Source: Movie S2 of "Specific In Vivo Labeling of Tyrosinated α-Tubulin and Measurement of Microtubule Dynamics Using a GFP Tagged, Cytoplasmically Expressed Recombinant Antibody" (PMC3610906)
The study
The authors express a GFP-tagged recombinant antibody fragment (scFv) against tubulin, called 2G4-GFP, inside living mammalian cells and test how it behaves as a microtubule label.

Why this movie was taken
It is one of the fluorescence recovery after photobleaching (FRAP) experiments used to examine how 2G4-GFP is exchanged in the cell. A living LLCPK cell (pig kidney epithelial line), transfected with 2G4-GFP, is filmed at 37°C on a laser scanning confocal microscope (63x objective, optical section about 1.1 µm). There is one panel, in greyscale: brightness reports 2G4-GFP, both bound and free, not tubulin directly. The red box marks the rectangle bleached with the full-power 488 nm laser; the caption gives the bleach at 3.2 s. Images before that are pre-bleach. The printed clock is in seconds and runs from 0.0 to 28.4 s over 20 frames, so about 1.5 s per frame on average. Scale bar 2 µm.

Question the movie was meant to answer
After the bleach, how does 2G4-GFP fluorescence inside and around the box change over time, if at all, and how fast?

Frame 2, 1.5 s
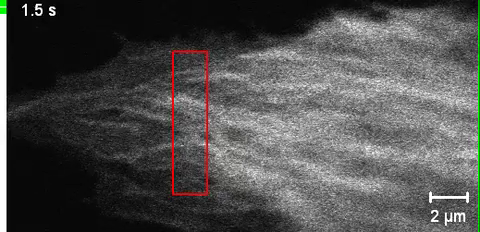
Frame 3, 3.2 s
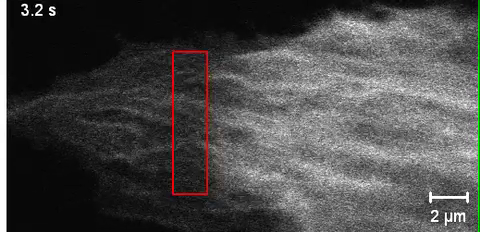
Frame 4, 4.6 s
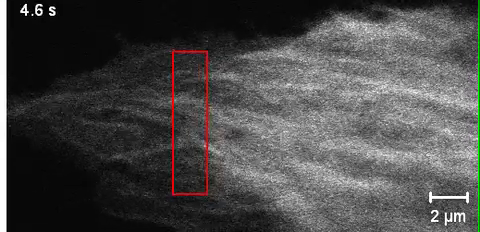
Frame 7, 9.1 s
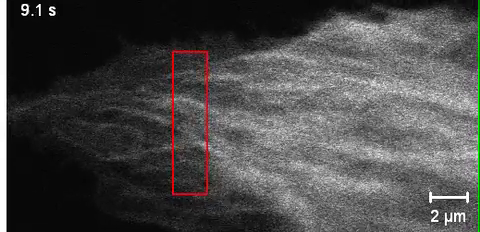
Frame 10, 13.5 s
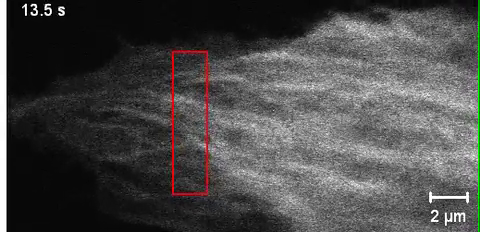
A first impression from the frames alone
Bound-looking and diffuse 2G4-GFP lose and regain fluorescence almost in step, on microtubules that stay in place. Frames: fibres beside the box dim with the surrounding haze at the bleach. From 3.2 to 9.1 s, fibres inside the box return on nearly the same paths, almost together with the gaps between them. Knowledge: a long-lived bound label would leave dark segments on fibres after the haze refilled, and plus-end growth is too slow to rebuild fibres across a box nearly 2 µm wide in one scan. Inference: the fragment probably binds and releases within about a scan, so arrival by diffusion sets much of the pace. A tubulin binder can thus mark microtubules clearly while staying on any one site only briefly. Out-of-focus haze overlapping the fibres limits the confidence.

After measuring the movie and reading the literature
Antibody label on microtubules is quickly replaced
In both cells filmed, after a laser darkened a small box, an antibody fragment on microtubules dimmed and returned nearly together with the same molecule around them, which fits quick exchange paced partly by diffusion, but the time it stays bound could not be measured reliably.

Two tests limit this report. Box width was not varied in one cell, so the direct test of diffusion against unbinding cannot be run. And when I planted known off-rates in unbleached parts of the movie, my fit did not return them: 0.154/s came back as 0.1-1/s, and near-instant exchange as 0.3-10/s. I give no off-rate.

The observation itself holds. In the bleached box, haze-removed fibre contrast falls to 0.47 and total brightness to 0.48 of pre-bleach; the next scans read 0.65 and 0.67, then 0.71 and 0.75. Against only the darkest gaps, fibres trail by 0.03-0.12, about the wander of unbleached fibres. Paths match the pre-bleach pattern at first, then drift. The second 2G4-GFP movie behaves alike, trailing by 0.09-0.14. In both cells, fibres outside the box dim with their surroundings in the first image. In the one GFP-tau cell, fibres trail far behind gaps (0.15 against 0.38) and fibres beside the box keep most label. Counts: 2 of 2 2G4-GFP cells, 1 of 1 tau cell.

In this movie the dimming also travels, deepest at 3.2 s in the box and 12.1 s at 3.5-5.5 um into the tip. One effective diffusion coefficient, 1.6-2.0 um2/s, reproduces it and the box recovery. A coarser model prefers 1.2-1.8 here and 1.8 in the second cell, and fits slow exchange worse.

My reading is that the fragment exchanges within a few seconds and that diffusion, slowed by binding, sets part of the pace. That is inference. Against a stronger version: the lag in this box is also what an off-rate near 0.3/s would give, and this box's own recovery constant is 0.33/s, so pure unbinding control is not excluded. Exchange within one 1.5 s scan is possible, not shown. Out-of-focus microtubules in the gaps would make agreement partly automatic. Strips outside the box favoured slow exchange or fitted nothing, and calibration shows them insensitive.

The source paper already reports fast, near-complete recovery, spread beyond the box for 2G4-GFP but not tau, mixed diffusion and turnover, and the value of weak binders. What is left is the fibre-against-gap comparison, the travelling dimming and an effective diffusion coefficient. They raise, without settling, doubt about reading the half-time as an off-rate, as FRAP theory would warn.

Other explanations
1) Binding-limited recovery with k_off equal to the recovery constant (0.33/s in S2, 0.22/s in S3). For: the lag has the size expected at about 0.3/s. Against: the spatial model fits k_off 0.2-0.6/s worse (S2 0.060-0.071 against 0.053; S3 0.079-0.092 against 0.050), with one free diffusion coefficient tried; travelling dimming needs transport. A mixed regime is likely. 30%.
2) Out-of-focus or unresolved microtubules fill the 'gaps', so agreement is partly built in. Gaps are about 60% of fibre brightness. Against: haze-removed contrast halves and returns; tau shows a clear lag. Tau's image is sharper, so it is not a perfect control. 15-20%.
3) Laser spill onto fibres outside the box. Against: little in the tau cell, and delayed dimming 2-5.5 um away. Not excluded within about 1 um. 10%.
4) New polymer growth: 8.5 um/min is about 0.2 um per scan against 1.75 um; paths unchanged; paper cites about 200 s for tubulin. Under 2%.
5) Focus or lamp drift: far region 0.94-1.01. Under 3% for the box; fibre movement does affect rates.

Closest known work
NEAREST: PMC3610906 (source, opened): already concludes rapid turnover, weak MAP-like binding, diffusion out of the box. Left as new: haze-removed fibre-against-gap comparison, the delayed travelling dimming, and an effective diffusion coefficient for 2 cells.
PMC8205911 (opened): FRAP theory with binding; in the effective-diffusion regime D_eff is estimable and k_on, k_off are not. Same principle and explains why my off-rate fit fails; no microtubule label.
PMC5507856 (opened): GFP-doublecortin, rapid complete exchange on microtubules by FRAP; a MAP.
PMC7659708 (opened): A1aY1 binder of tyrosinated tubulin, Kd 1.6 uM on peptide; no in-cell FRAP in the passages returned.
PMC4036722 (opened): actin chromobody described as transiently binding; no FRAP passage returned.
PMC12885479 (opened): three tyrosinated-tail biosensors; no match for 2G4 or FRAP.
PMC4918323: abstract only, anti-tubulin nanobodies.

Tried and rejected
Off-rate from fibre excess driven by the gap curve: gave S2 1.5/s (0.3-10), S3 0.5/s (0.3-1.5), tau 0.3/s (0.15-0.7); these overlap, and the planted calibration failed, so they are not used, and a 3- to 10-fold underestimate stated in my first draft is withdrawn.
Outside strips: L15-40 and L40-70 favour 0.05/s, with poor fits at L40-70; R15-40 about 0.3/s; S3 strips about 0.5/s. Planted strips return 0.05/s for nearly any true value: insensitive.
Later fibre contrast outside the S2 box stays low (0.65-0.76 at L15-40 and L40-70) while gaps are 0.73-0.89; unexplained, perhaps fibre movement.
R3-13 fibre contrast falls to about 0.5 while its mean recovers; fixed-pattern slopes decorrelate generally.
Late S3 slopes diverge above 2 and are discarded.
Plain effective diffusion and fast reaction-diffusion cannot be told apart (0.0530 and 0.0532 in S2).

